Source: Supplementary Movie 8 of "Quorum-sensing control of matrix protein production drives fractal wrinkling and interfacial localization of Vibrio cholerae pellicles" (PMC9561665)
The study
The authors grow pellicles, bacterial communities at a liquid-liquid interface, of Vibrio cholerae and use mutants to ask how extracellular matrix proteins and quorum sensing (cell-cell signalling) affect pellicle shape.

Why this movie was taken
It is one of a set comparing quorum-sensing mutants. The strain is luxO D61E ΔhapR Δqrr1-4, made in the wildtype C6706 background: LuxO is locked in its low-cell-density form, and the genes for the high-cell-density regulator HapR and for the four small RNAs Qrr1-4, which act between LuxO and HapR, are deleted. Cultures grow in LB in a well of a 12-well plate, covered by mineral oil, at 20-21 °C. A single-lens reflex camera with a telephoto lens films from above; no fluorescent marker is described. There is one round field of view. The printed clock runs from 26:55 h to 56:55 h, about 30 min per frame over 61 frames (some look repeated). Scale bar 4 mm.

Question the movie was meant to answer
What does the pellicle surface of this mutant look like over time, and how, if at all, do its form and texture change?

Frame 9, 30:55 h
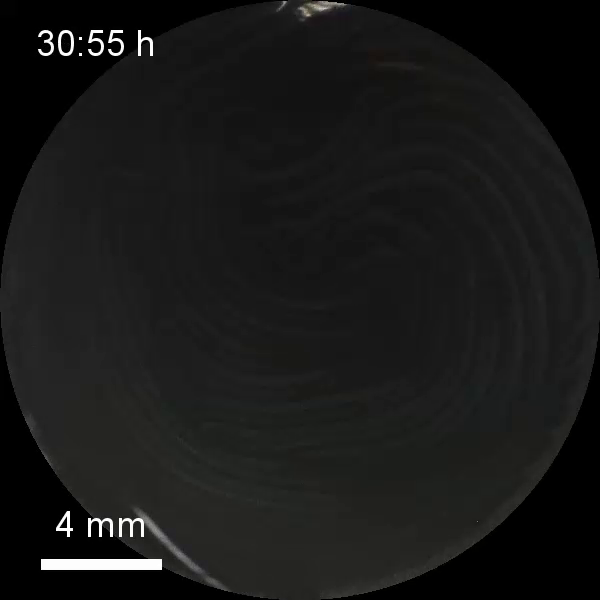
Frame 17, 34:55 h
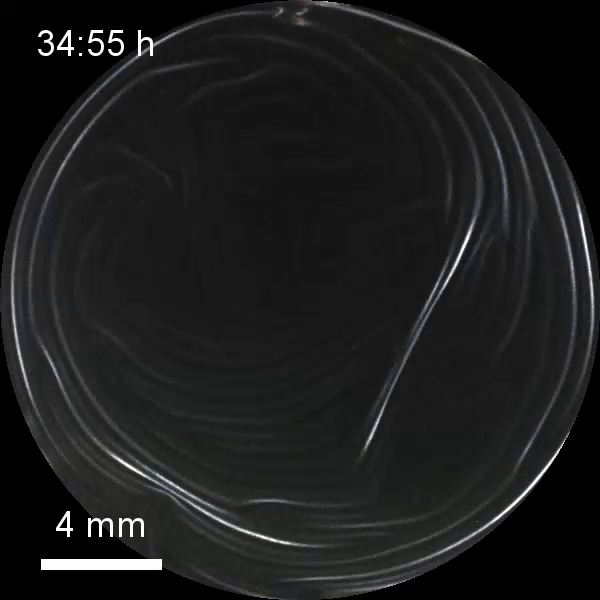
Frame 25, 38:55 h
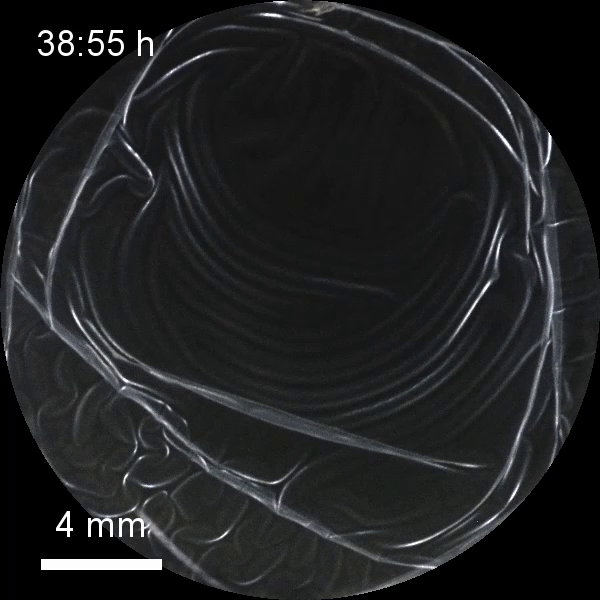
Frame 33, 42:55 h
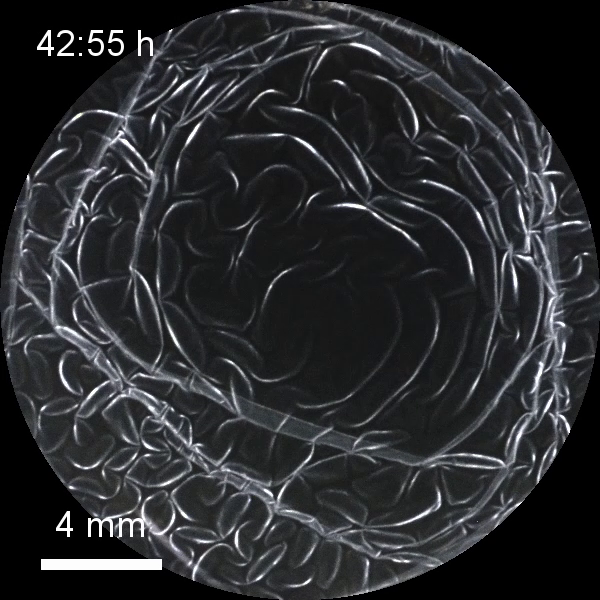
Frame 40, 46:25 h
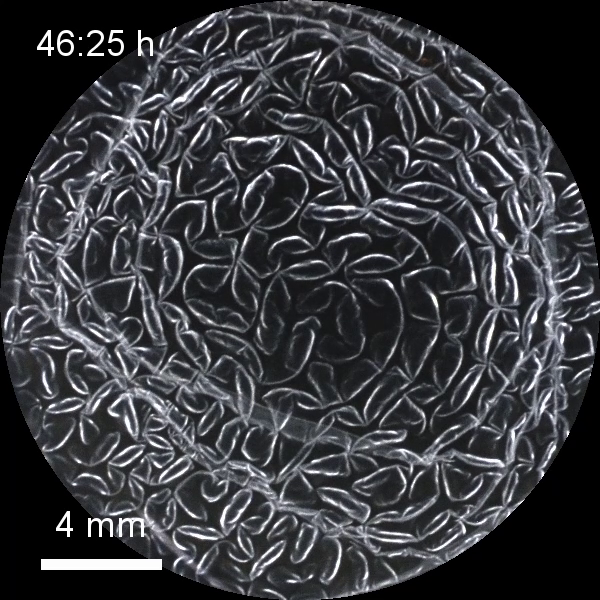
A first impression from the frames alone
Film cut off by a fold wrinkles in all directions and holds its pattern hours before the interior does. Seen: the 7 o'clock segment is nearly smooth when its fold completes at 35:55 h, gains faint curled wrinkles without common direction, and keeps many of them as they sharpen. The interior is still being redrawn until about 41:25 h. The two regions share the same culture and age. Inference: locking may depend on being enclosed between a fold and the wall as well as on film age. Folding may remove compression in one direction and isolate the patch from sliding. Faster growth near the wall, or a thinner film left behind, could also explain it.

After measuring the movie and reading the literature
Folds turn wrinkles in the film they cut off
When a floating bacterial film throws a long straight fold, the wrinkles in the strip it cuts off lose much of their alignment with the fold within about an hour in 7 of 7 strips (two cultures), and 4 of 7 end up running across it, but only some of these strips settle into a lasting pattern soon after being cut off.

In this Vibrio cholerae pellicle, long straight folds form near the well wall from about 35:30 h. The first reader noted that the strip cut off at 7 o'clock wrinkles in all directions and keeps its pattern hours before the interior.

First, what limits the claim. No barrier experiment can be run on these movies, stress and thickness were not measured, and each strain has one well. In the ΔhapR movie, the only other one with comparable folds, enclosed film did not generally settle early: the upper-right segment, closed by 33:30 h, was redrawn until about 41 h.

The timing in the main movie is real. The 7 o'clock strip's one-hour correlation rises from 0.18 to 0.72 as its fold closes, against a displaced null of 0.21, and it holds from 36.4 h; the interior holds from 41.4 h. All 3 segments lead the interior, by 3 to 5 h. Only 2 of 3 lead unfolded film near the wall (38.4 h), so part of the lead may be nearness to the wall. The pattern also drifts: its correlation falls to 0.48 over four hours.

Direction is clearer than timing. The share of wrinkles running along the fold falls at closure in 7 of 7 segments of two movies. Wrinkles then run clearly across the fold in 4 of 7, show no preference in 1, and still lean along it in 2. Two unfolded near-wall regions kept their direction meanwhile. In the 7 o'clock strip 'all directions' is nearly right, with a weak lean across the fold.

A fold absorbing the film's excess across itself, leaving compression along its length, would explain this. That is inferred. Whether it makes film settle early is less sure. At moderate wrinkle strength, film with mixed directions is more stable than aligned film in 4 of 5 movies; the fifth shows no difference, and at the lowest strength the relation vanishes or reverses, where glare may dominate. Folds are not needed for settling: the qrr2-induced pellicle settles without them. Nearness to the wall is no general rule: in ΔhapR the unfolded left edge is latest, and in two further movies the edge follows the centre.

The source paper shows end states only (Figs 5 and 6), and I found no mention of these folds in its text, supplement or reviews. The nearest paper opened, PMC8157956, describes ridges arising across primary wrinkles film-wide. What remains new is modest: a fold locally turning wrinkles in a living film, in two strains.

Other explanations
1. Enclosure isolates the strip from sliding (about 25% as main cause of locking). For: S8 lock map follows the folds; ΔhapR unfolded left film is not locked by the end of the measured range. Against: ΔhapR upper-right segment, closed f20 (33:30 h), lock 41.0 h; bottom segment, closed f24 (35:30 h), lock 41.5 h. Not necessary either: S9 locks without such folds.

2. Position or faster growth near the wall (about 25%). For: S8 lock falls from 42.4 h (centre) to 37.9 h (edge), and unfolded 4-5 o'clock film leads the interior by 3 h. Against: ΔhapR left near-wall film is the latest region; edge follows centre in S5 (56.0/52.7 h) and S9 (54.0/52.5 h), and S7 shows little difference (42.5/43.0 h).

3. Thinner or damaged film outside the fold (about 15%). Not testable from a top view with uneven light.

4. Artefact of fold lines, glare, contrast or region choice (about 5% for S8 timing). Against: displaced nulls at most 0.34 in S8 segments, amplitude comparison, clipping, polygons eroded before measuring direction. The threshold was not varied for lock times, but full lag-1, lag-2 and lag-4 series were inspected.

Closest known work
PMC8157956 (Qin et al. 2021, PNAS; opened) is nearest. Same: V. cholerae pellicle under oil compressed by the walls; transient primary wrinkles along one direction; later curved ridges orthogonal to them. Differs: it treats this as a film-wide secondary instability and says pellicles differ radically from the wrinkle-to-fold route of passive films; in the passages read there are no wall-cutting folds or separate segments. It cites B. subtilis wrinkle cascades at the wall from edge and capillary effects.
PMC9561665 (source, opened): stages and end states only.
PMC5520158 and PMC4355740: title and opening only; general wrinkle domains and stress-set wrinkle shape.
Left as new: a straight fold in a living pellicle turning the wrinkles of the strip it cuts off, seen in two strains. That folds relieve compression across themselves is established thin-sheet knowledge.

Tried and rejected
- Enclosed film locks early as a rule: against, ΔhapR upper right and bottom. In the upper-right segment the upper half was near zero correlation for about 3 h after closing and the lower half started stable (lag-1 0.84) then fell to about 0.4.
- Near-wall film always locks first: against, ΔhapR left, S5, S9.
- Wrinkles without common direction as a rule: against, ΔhapR segments S about +0.4 to +0.5.
- Contrast alone: against, amplitude comparison.
Limits: ΔhapR interior lock (43.0 h) rests on the last measured frame pair, so its leads are provisional. ΔhapR lower-right segment stayed mostly at 0.6-0.8 from closure but dipped to 0.46 near f31, so its strict lock is 40.0 h. Pixel lock maps are unreliable at folds, glare and scale bar. Closure frames of the 10 o'clock and inter-fold segments are approximate; the 4-5 o'clock region slightly overlaps the inter-fold one. Film thickness, peeling and a barrier at chosen ages could not be tested.

